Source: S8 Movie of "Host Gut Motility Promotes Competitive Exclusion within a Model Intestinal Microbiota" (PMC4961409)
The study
The authors colonise germ-free larval zebrafish with one or two native gut bacteria (Aeromonas and Vibrio), follow the populations by plating and light sheet imaging, and test whether host properties of the gut affect them. One test uses ret mutants, in which development of the enteric nervous system is disrupted.

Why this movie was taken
It is the wild-type example, paired with a separate movie of a ret mutant. It shows the intestine of a live, conventionally raised (not germ-free) wild-type larva at 6 days post-fertilization. In this paper "wild type" covers both ret+/+ and ret+/- siblings. Single-panel, greyscale differential interference contrast (DIC) microscopy; no fluorescent marker, so contrast comes from the tissue itself. The printed clock runs from 0 to 60 s over 301 frames, about 0.2 s per frame. Scale bar (white, lower right) 50 µm. Which end is anterior is not stated for this movie.

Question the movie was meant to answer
What movements, if any, does the intestine of a wild-type larva show over one minute, and what are their location, direction, timing and size?

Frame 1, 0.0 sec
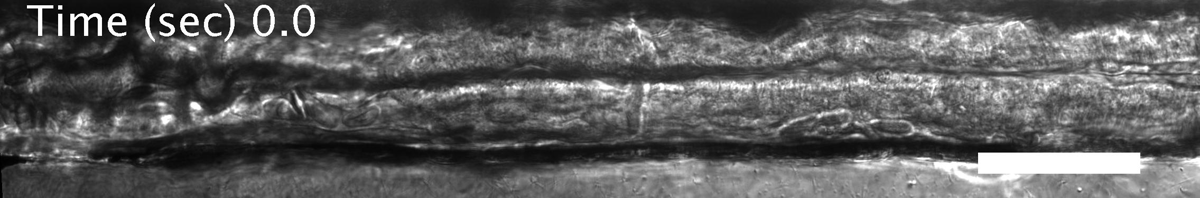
This is the gut of a living 6-day-old larva: a tube of polarised epithelium around a lumen, wrapped in thin circular and longitudinal smooth muscle. In zebrafish generally, rhythmic contraction arises in the muscle and its pacemaker-like interstitial cells, while enteric neurons, derived from neural crest in a process that needs Ret signalling, coordinate it into propagating waves. Those waves mix and expel contents, so they could decide which bacteria keep their place. This larva sets the baseline for the ret mutant, but "wild type" here includes ret+/- animals, some of which have fewer enteric neurons and weaker motility (PMC5130169), so a fully intact enteric nervous system cannot be assumed.

The two epithelial walls lie close together along most of the segment, each a finely granular band roughly 15-20 µm thick, leaving the lumen as a narrow cleft. This stretch therefore holds little material and is not distended. Toward one end the walls diverge and become folded, and the wider space holds a rounded, faintly textured body, possibly luminal content or a fold of epithelium. That end may be the intestinal bulb, but the orientation is not given. Muscle and neurons cannot be distinguished without a label.

A single frame cannot separate resting from contracting tissue; wall displacement, and whether it travels along the tube, will have to show that.

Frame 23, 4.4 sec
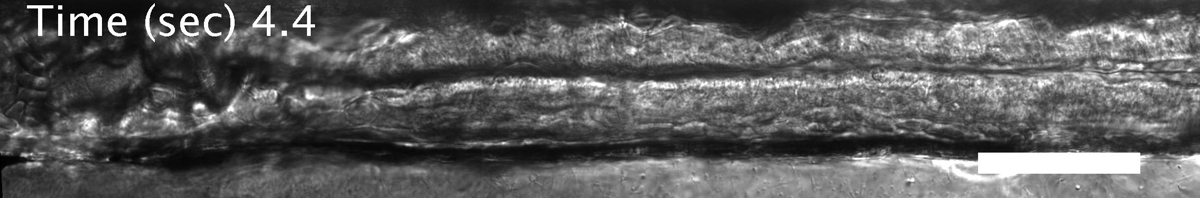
The gut begins to move just before 3 s, and the two parts draw together at the junction between them. From about 2.8 to 4.2 s the folds of the wide end shift some 2 µm toward the narrow segment, while the narrow segment slides 1-2 µm the other way as a whole. Tissue outside the gut hardly moves. Opposed motion onto one place fits muscle beginning to shorten at the junction, and the lower fold beside it rises into the lumen, although some of that may be tissue shifting in depth. The narrow segment keeps its lumen width and outline, so no wave has yet run into it.

The faster changes are probably blood flow. Capsule-shaped outlines cross the wall midway along the narrow segment and then run along the outer lower wall in both directions from there: toward the wide end on the near side and away from it on the far side, at tens of micrometres per second, while the epithelium around them stays put. That fits elongated erythrocytes entering a vessel on the gut from a crossing branch. These cells should not be counted as gut contractions.

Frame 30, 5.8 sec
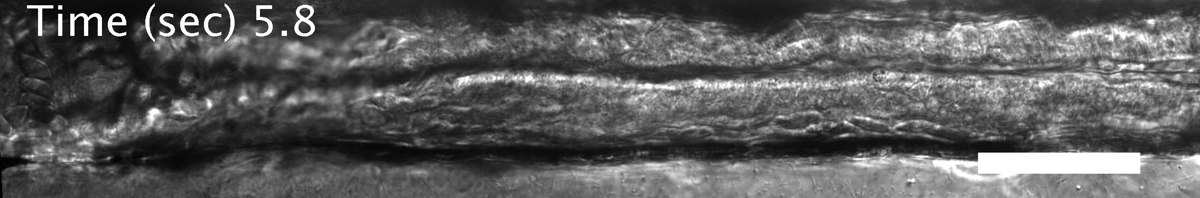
Two waves now leave the junction in opposite directions. Toward the wide end, the folded lining and the textured body in the lumen are pulled 5-6 µm away from the narrow segment, fastest from about 4.8 to 5.6 s, and the lower wall's lining and outer margin lift inward. The linings close together over about 50-60 µm of the wide end, by up to 4 µm. In the same seconds both walls of the narrow segment are jerked the other way, by 2-3 µm: first just past the mouth at about 4.5 s, then about 90 µm farther along by 5.8 s, a spread of 60-70 µm/s. The lumen bulges by 1-2 µm at the mouth as the wave passes.

In wild-type larvae generally, forward waves start at the junction of intestinal bulb and intestine while the bulb churns with waves running toward the mouth (PMC5130169). This pattern fits that, so the wide end is probably the bulb. Circular and longitudinal muscle could act together, though neither layer is resolved. The folds also blur, so some tissue shifts in depth. Cells still stream along the outer lower wall farther along.

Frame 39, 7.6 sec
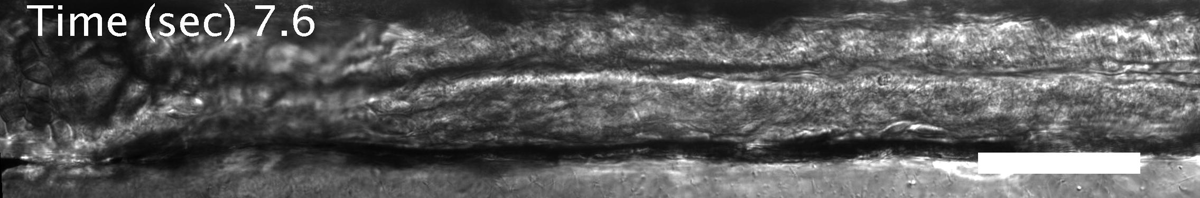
The wave runs on down the narrow segment while the wide end is pulled a second time. The travelling front passes the middle of the segment at about 6 s and has moved some 50 µm farther by 7.6 s, near 35 µm/s and so slower than at the start. As it passes, both walls are carried about 3 µm away from the wide end. In the lower wall the grainy interior reorganises into arched streaks and the lining rises by 1-2 µm, and farther along the outer margin draws inward, so the epithelium is being bent or sheared. Behind the front, the tissue nearest the mouth already slips back by about 1 µm.

The lumen changes width by only about 1 µm here and stays open, so this wave is mostly lengthwise and carries no evident contents. A small round structure beside the lumen, ahead of the front, has moved only about 1-2 µm.

At the wide end the folds creep another 1-2 µm away from the narrow segment, then jerk about 1 µm more after 7.2 s, roughly 2 s after the first pull. The muscle there is probably being activated repeatedly. Erythrocytes still pass along the outer lower wall.

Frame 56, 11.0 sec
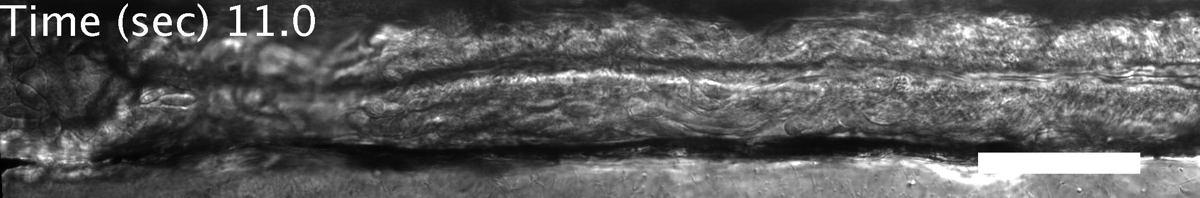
The wave reaches the far part of the narrow segment, and blood flow along the gut stops behind it. The small round structure beside the lumen is carried about 5 µm away from the wide end and about 1 µm outward, mostly before 10 s. Its late start fits a deformation still travelling at roughly 30-35 µm/s. Nearer the mouth, both walls meanwhile slide back about 3 µm toward the wide end, so the tissue recoils once the front has passed. Arched streaks in the mid-segment lower wall become more pronounced. The cleft stays open, and no contents are clearly carried.

The wide end is still active: its second pull runs on to about 8.8 s and a third shifts the folds some 2-3 µm away from the narrow segment near 10.4 s, so pulls there come roughly every 2-3 s. Two oval bodies, about 7 and 10 µm long, come into focus in the lining by 8.2 s and ride along with the third pull. They could be halted erythrocytes or epithelial cells.

Beyond the crossing branch, the stream of erythrocytes stops between about 8.5 and 9.3 s, and oval outlines then stand still in the lower wall. Compression of the vessels by the contracting wall could do this.

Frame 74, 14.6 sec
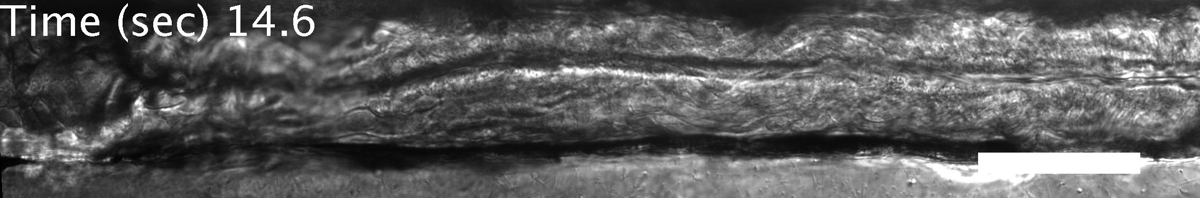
The gut is relaxing after its first series of contractions. The folds of the wide end move 3-4 µm back toward the narrow segment, mostly from 11.8 to 13.4 s, while the lower wall just beyond them eases about 1.5 µm outward. This reverses the earlier pulls, so muscle letting go and the wall springing back explain it best. The near half of the narrow segment slides about 2-3 µm toward the wide end, fastest around 12 s, so the two parts again converge on the junction. Farther along, the small round structure beside the lumen drifts back only about 1 µm. The cleft remains open.

Part of the wide-end motion is in depth: a rod-like edge sharpens nearby, and of the two oval bodies the smaller loses its outline first.

Blood flow has not returned. No outlines stream along the outer lower wall or through the crossing branch, and ovals in the lower wall keep their places relative to the tissue for seconds at a time. The halt therefore extends along most of the visible gut and is not confined to the oval bodies at the wide end. Vessels held compressed would explain it, though a general slowing of the circulation is possible.

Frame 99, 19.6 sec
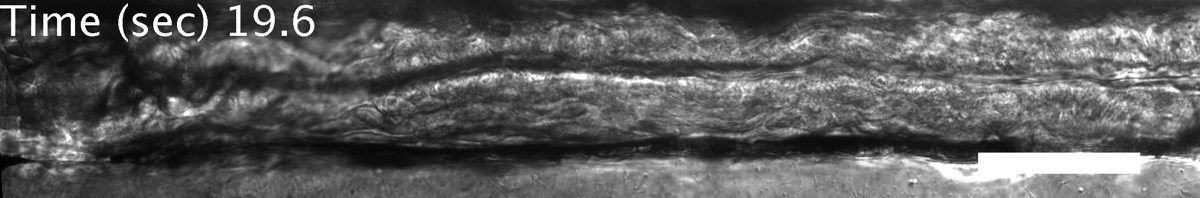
The far half of the narrow segment now recoils, and the wide end goes on relaxing. The small round structure beside the lumen moves about 5 µm back toward the wide end, fastest between about 16 and 18 s, and has stopped by 19 s; both walls around it shift 3-4 µm the same way. The near half had already slid back, so recoil has spread along the segment as the wave did, later and more slowly. This fits smooth muscle relaxing and the wall springing back. The cleft bends slightly but stays open, without visible transport.

At the wide end, the lower lining creeps about 2 µm toward the narrow segment, while a nearby rod-like edge shifts only about 1 µm. The folds there are thus still returning from the earlier pulls rather than being pulled again. After 17.2 s the lining forms rounded, scalloped folds, probably as the slackening epithelium bunches, with some movement in depth.

Oval outlines lie within the lower wall near the narrow segment's mouth but do not stream through it, and the crossing branch remains empty of moving cells. Blood flow along the gut therefore seems to be still halted.

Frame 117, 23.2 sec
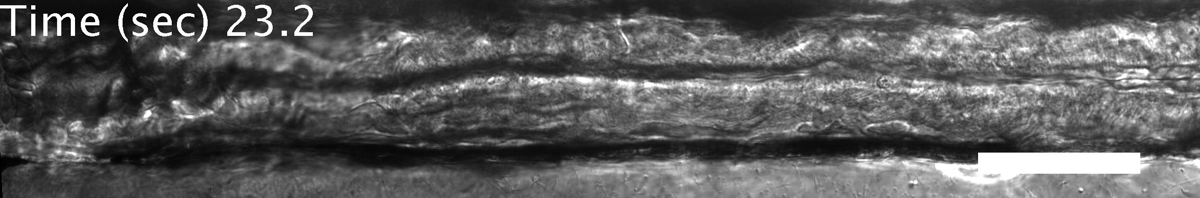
The gut wall is almost at rest, and blood flow is starting again. From about 20 s, oval outlines move along the lower wall from mid-segment toward the wide end at roughly 15 µm/s, slower than at the beginning of the recording, and pass the mouth of the narrow segment one after another. Beyond the crossing branch a single dark cell creeps the other way, away from the wide end. Flow thus returns about 10 s after the wall stopped being pulled, on the near side first, which fits vessels reopening as the muscle relaxes.

The narrow segment only creeps about 1.5 µm away from the wide end, so the recoil has finished; the cleft keeps its width and no contents visibly pass. A pause between contractions fits intermittent motility, but no period can be read yet.

At the wide end, a rounded body about 5 µm across sharpens in the lower lining without sliding along the gut, and by 22.6 s a second rounded contour appears beside it. The folded epithelium is therefore probably moving through the focal plane. A curved edge emerges in the upper wall from about 20.8 s, then stays still, suggesting a small depth shift there too.

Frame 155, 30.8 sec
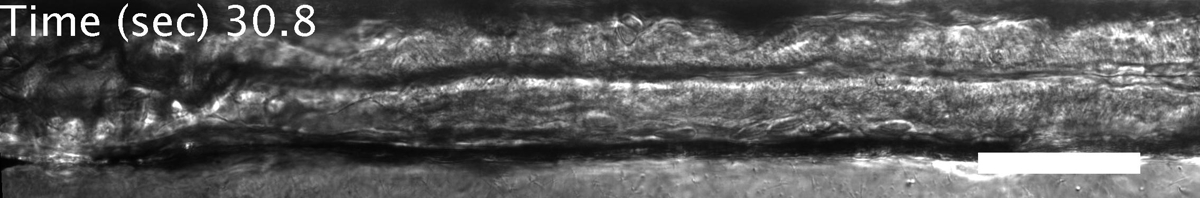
The narrow segment stays quiet for these 7.6 s, so this gut can rest for several seconds without any wave passing, and its circulation recovers. Near the mouth, single erythrocytes keep moving toward the wide end, and striped and rod-like bodies replace one another in the lower wall while the epithelium stays put. Farther along, cells come first in brief bursts near 24 s, then as a steady stream through the crossing branch and the outer lower wall from about 27.5 s. Flow has thus returned along the whole visible segment only in this rest.

The small round structure beside the lumen holds within about 1 µm, the cleft keeps its width, and no contents move along it. The slow shift of about 1 µm toward the wide end is shared by tissue outside the gut, so it is movement of the larva rather than a contraction.

The wide end keeps reshaping slowly. A lozenge-shaped fold 7-8 µm long in its lower lining sharpens at 24.4 s, then shrinks to a small spot by about 27 s with little sliding, so tissue is probably turning through the focal plane. After about 28 s the opposite lining eases about 1 µm outward, and the lumen there begins to widen.

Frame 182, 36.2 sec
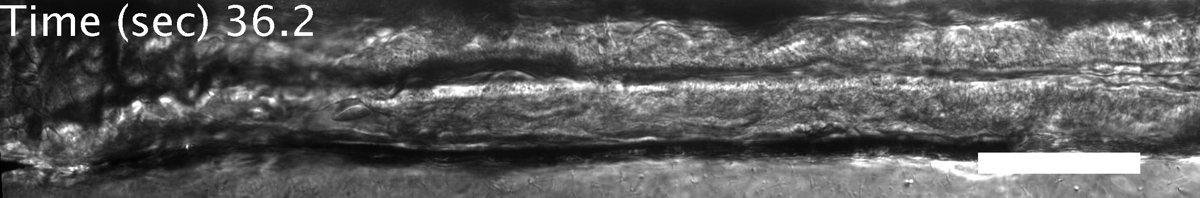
The wide end fills and then empties into the narrow segment, as the second contraction begins. From about 31 to 35.5 s the linings around the mouth part, opening the lumen from about 7 to 13 µm; fluid probably collects there. Then, in under a second, the linings close again by 3-5 µm over some 50 µm of the wide end (fastest at 35.7-36.1 s), its folds shift 2-3 µm away from the narrow segment, and the lower wall's outer margin lifts inward. Tissue outside stays fixed. Direction and site match the first series about 31 s earlier, though two events do not establish a period.

In the same moment both walls of the narrow segment are pushed outward just past the mouth, and a dark pocket about 60 µm long opens there. As the pocket opens where the wide end closes, luminal fluid is probably being driven out of the wide end into the narrow segment. A low arch about 20 µm long within it, clear by 36.2 s, could be displaced luminal material or a lifted fold of lining. Beyond the pocket the walls still hold their place.

Erythrocytes keep flowing along the lower wall until about 36 s.

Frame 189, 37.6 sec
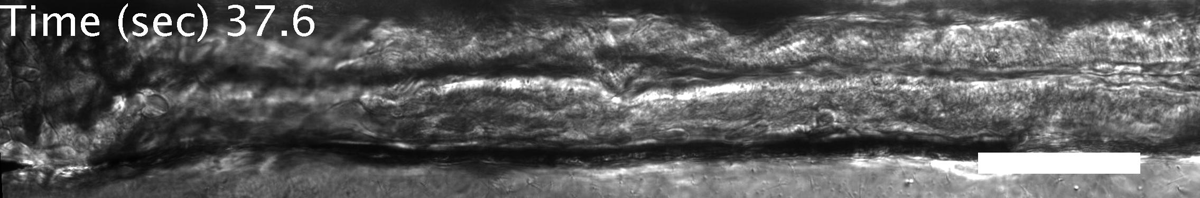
The fluid-filled pocket now travels along the narrow segment with a closing contraction behind it. The linings part first just past the mouth and then about 60 µm farther by 36.8 s, some 50 µm/s, reaching a separation about 5 µm above rest midway along; at each place they close again about a second later. This order, opening ahead and closing behind, is what a peristaltic wave does to luminal fluid, and it shows motility that propels rather than only mixes. Both walls are also dragged 2-4 µm away from the wide end as the wave passes.

Midway along, the lower lining bends outward by 3-4 µm as the pocket arrives, and a granular wedge fills the space beside it, sharpening into a V by 37.6 s. The wedge could be upper wall folding in as circular muscle tightens, or luminal material caught there; the dark lumen beside it stays at least partly open.

The wide end is pulled a second time, by about 4 µm, mostly after 37.0 s, again away from the narrow segment, so contractions there recur within 2 s as in the first series. An oval body sharpens in its lining, suggesting depth movement. The far narrow segment holds its place.

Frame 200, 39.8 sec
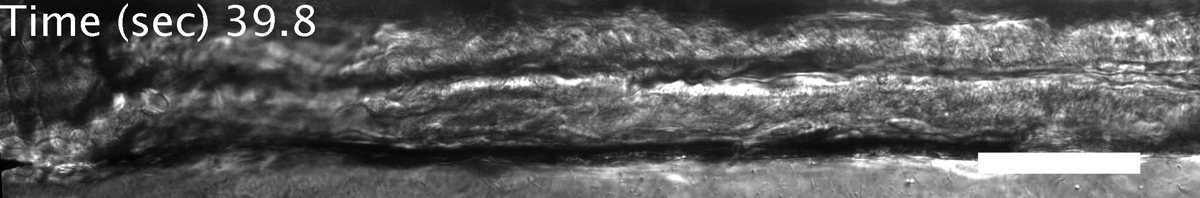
The pocket moves on past the fold, and its advance slows. The V loses depth between 38.0 and 38.4 s, leaving a small step, as the lumen there narrows again. Ahead of it the linings part by 3-4 µm at successive places, advancing roughly 30 µm from 38.0 to 39.4 s (about 20 µm/s, less than half the speed at the mouth). Beyond the fold the upper lining draws outward by about 3 µm, so the cleft shifts as well as widens. Both walls are carried 2-4 µm away from the wide end behind the front, and 1 µm even ahead of it.

This sequence favours a contraction pushing fluid along over a single static buckle. Thin wavy lines appear in the cleft from 38.0 s, perhaps mucus or loosened lining thrown into ripples; no single particle is seen to cross. The wide end eases back by less than 1 µm.

Oval outlines about 12 µm long pass along the outer lower wall, away from the wide end, until about 39.3 s. The crossing branch then empties of moving cells, as it did in the wake of the first wave.

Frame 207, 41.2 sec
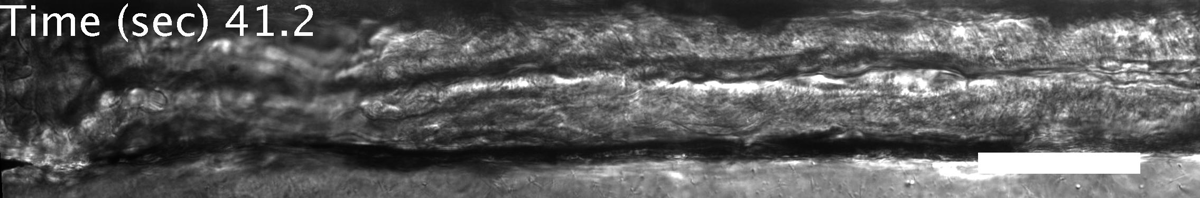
The wave speeds up again and drives its pocket farther down the narrow segment. Where the cleft was about 4 µm wide at 39.8 s, the linings separate to roughly 7 µm by 41.2 s, mainly after 40.0 s, and the pocket ends in a sharp taper pointing away from the wide end. Its leading edge advances some 40-50 µm in little over a second, whereas a ring-like body at the lumen's edge and a bright speck in the lower wall move only about 2 µm the same way. The deformation outruns the tissue, as a travelling wave does.

The cleft behind closes by 1-2 µm within about a second of opening, so fluid is probably being squeezed forward and is distending the wall ahead. Active relaxation ahead of the contraction could help to open it. The pocket has now come some 170 µm from the mouth in under 6 s, about 30 µm/s on average, the clearest sign of transport here even though no particle marks it.

The wide end is pulled a third time, its folds shifting about 2-3 µm away from the narrow segment between 40.0 and 41.0 s. Renewed contraction there may add to the push. Beyond the taper the walls shift only about 1 µm.

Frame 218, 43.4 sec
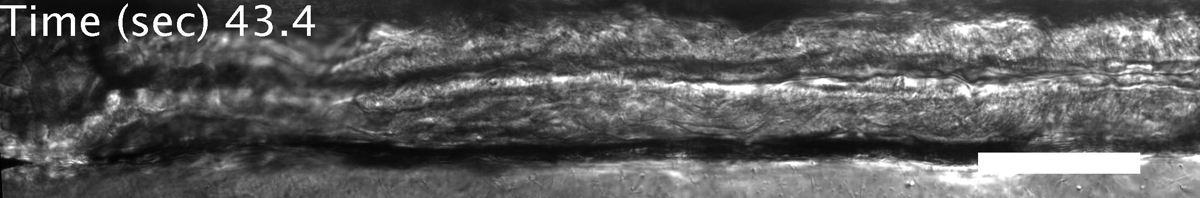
The travelling pocket is emptying as the wave fades in the far narrow segment. The linings close from about 7 µm to roughly 4 µm, mostly between 41.6 and 42.4 s, while the taper creeps only about 1 µm farther. Just beyond it the lumen then opens by 1-1.5 µm near 42 s, so at least some of the fluid probably seeps onward, though some could have slipped back.

Around the pocket both walls are still carried about 2 µm away from the wide end. The lower wall thickens as the pocket closes: its bright speck and outer margin move about 2 µm outward while its lining rises into the lumen. Lengthwise shortening could bunch the epithelium this way, although tissue turning through the focal plane is also possible. Oblique streaks appear in the wall just beyond the taper, so some strain passes farther along.

Behind the wave, the near half of the narrow segment is already sliding back about 2 µm toward the wide end, as it did after the first wave. From about 42.2 s the wide-end folds ease 1-2 µm the other way, so the two parts again draw together at the junction, probably as muscle relaxes. A few erythrocytes still pass in the outer lower wall at the far end; none move nearer the mouth.

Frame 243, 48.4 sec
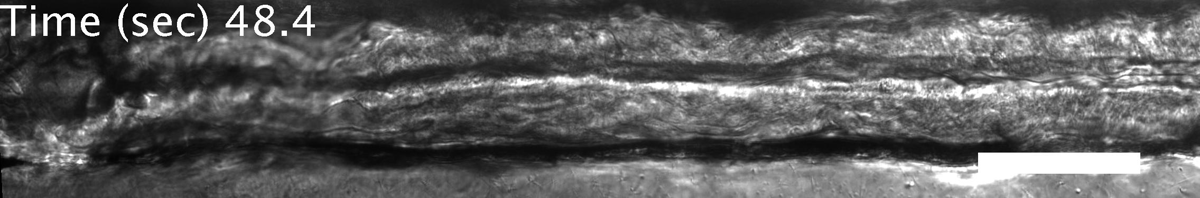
The gut relaxes after the second wave, first at the wide end and then in the narrow segment. Until about 45 s the lower folds of the wide end slip another 1 µm away from the narrow segment, so the return begun earlier is briefly interrupted. They then reverse, moving roughly 2-3 µm toward it and 1-1.5 µm outward. Smooth muscle relaxation and elastic recoil would explain this, as after the first pulls. A nearby rod-like edge sharpens almost in place and a hollow opens between two folds by 48.4 s, so the tissue is deforming locally and probably turning in depth.

Most of the narrow segment creeps about 1-2 µm toward the wide end, mainly between 44.5 and 46 s, while streaks in its lower wall arch and then soften. Farther along, a kink in the lower lining sharpens by 46 s. At about 47.7 s the segment begins a sudden slide toward the wide end, starting together along at least 150 µm of its length and reaching about 2 µm by 48.4 s. A start without a travelling front points to release of stored strain or to shortening along the whole segment, rather than to a new wave. No contents visibly move, and erythrocytes have not resumed streaming.

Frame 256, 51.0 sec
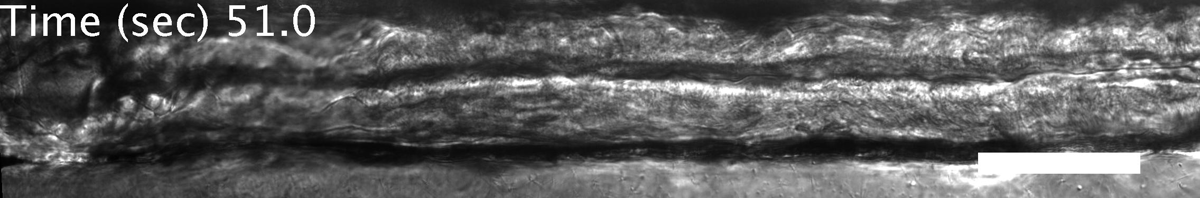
The narrow segment goes on sliding back toward the wide end, the largest lengthwise shift yet measured there. A ring-like body in the lower lining travels about 8 µm, most of it by 49.6 s (5-6 µm/s), and then slows. A round profile in the upper wall farther along moves the same way, so both walls take part. Specks in the tissue outside stay nearly fixed, so the gut itself is moving.

The shift is greatest in the far part of the segment and fades to almost nothing at the mouth, and the wide end itself moves less than about 1 µm. The tissue between is therefore being compressed lengthwise and is not simply towed by the wide end. Direction and timing resemble the recoil after the first wave, which fits smooth muscle relaxing. But this shift is about twice as large, so active longitudinal shortening could add to it.

The kink in the lower lining moves with the tissue and deepens into a notch, while oblique streaks replace the grain beneath: the epithelium is probably bunching or shearing, as such compression would make it. Scalloped folds reappear at the wide end, as after the first wave. The cleft stays open, with no clear transport of contents.

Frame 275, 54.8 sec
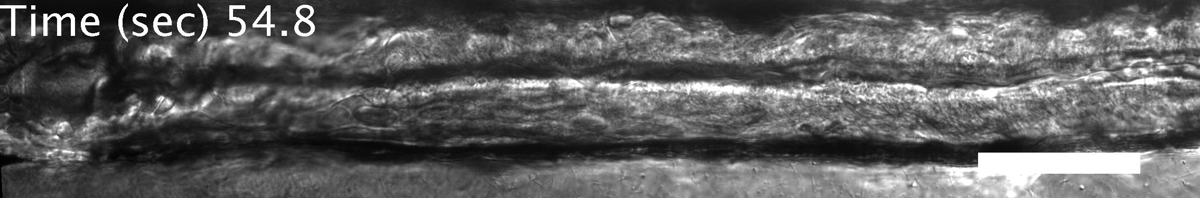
The narrow segment finishes its slide toward the wide end, then the whole visible gut starts back the other way. The notched lower lining in the far part moves another 3 µm or so toward the wide end, more than half of it by 51.6 s, slows to a halt near 52.8 s, and returns about 2-2.5 µm by 54.8 s. From about 53 s both walls shift about 2 µm away from the wide end along almost the entire narrow segment, and the wide-end folds drift 1-2 µm with them, while tissue outside stays fixed. One slow, shared motion without a front looks like elastic settling after an overshoot, although a pull from beyond the field could do the same.

Oblique streaks in the wall beneath the notch persist and darken, so the epithelium remains sheared. The cleft stays open without clear transport.

Blood flow is returning from the near side, as it did after the first wave: from about 50.5 s, and more often after 52.5 s, ovals move along the lower wall from mid-segment toward the mouth, and cells reappear in the crossing branch. Two small dark bodies in the lower wall farther along hold nearly still for about 3 s; they are probably stalled erythrocytes, since flow there has not restarted, though resident cells are possible.

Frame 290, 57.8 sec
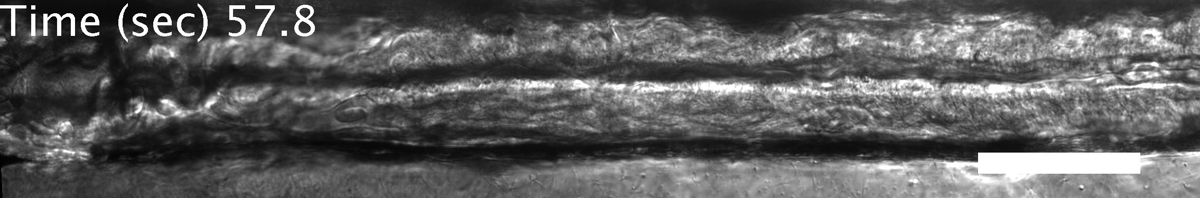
The narrow segment goes on settling away from the wide end, and its wall layers come back into register. Both walls move, by 1-2 µm near the mouth and about 3-4 µm in the far part that had slid back most, so each place returns roughly in proportion to its earlier displacement. Tissue outside the gut stays still. The wide-end folds drift about 1 µm the same way. With no front and no fresh pull, this is elastic settling more than a third wave, although longitudinal muscle lengthening along the segment would look the same.

As the deeper wall tissue catches up with the lining, the oblique streaks beneath the notch soften, as if the sheared epithelium is unloading, and the lining bunches into rounded lobes. The cleft stays open, with no clear transport.

Blood flow now spreads past the crossing branch to the far side: from about 56 s ovals again stream along the outer lower wall, away from the wide end. The two small dark bodies in the lower wall persist until about 56.8 s, then give way to an elongated outline at 57.2 s. That favours briefly stalled erythrocytes, set moving as flow returned, over resident cells.

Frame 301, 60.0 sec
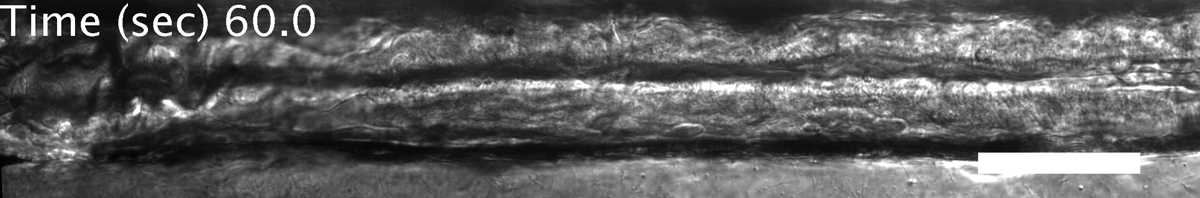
The gut wall has nearly come to rest, so the settling after the second wave seems to be over. A ring-like profile within the lower wall of the narrow segment stays within about 1 µm of its place, and the granular lining above it also holds. The deeper tissue still shifting at 57.8 s has therefore stopped. The wide-end folds barely move, and the cleft stays open without visible transport. This weakens the idea of a third wave and favours elastic settling.

Blood flow has come back with this rest and reaches the far end of the segment by about 58 s. A dark oval body about 11 µm long appears in the outer lower wall at 58.2 s, lingers until about 58.6 s, then fades, and another sits nearby at 60.0 s. Their size and turnover against still epithelium fit erythrocytes. Streaming in the crossing branch thus stopped behind both waves and returned in both rests, so circulation along the gut seems tied to motility rather than independent of it.

This minute shows two contraction episodes about 31 s apart. Each left the junction in both directions, entered the narrow segment and was followed by recoil. A third at that interval would fall after recording ends, so rhythm remains unproven.

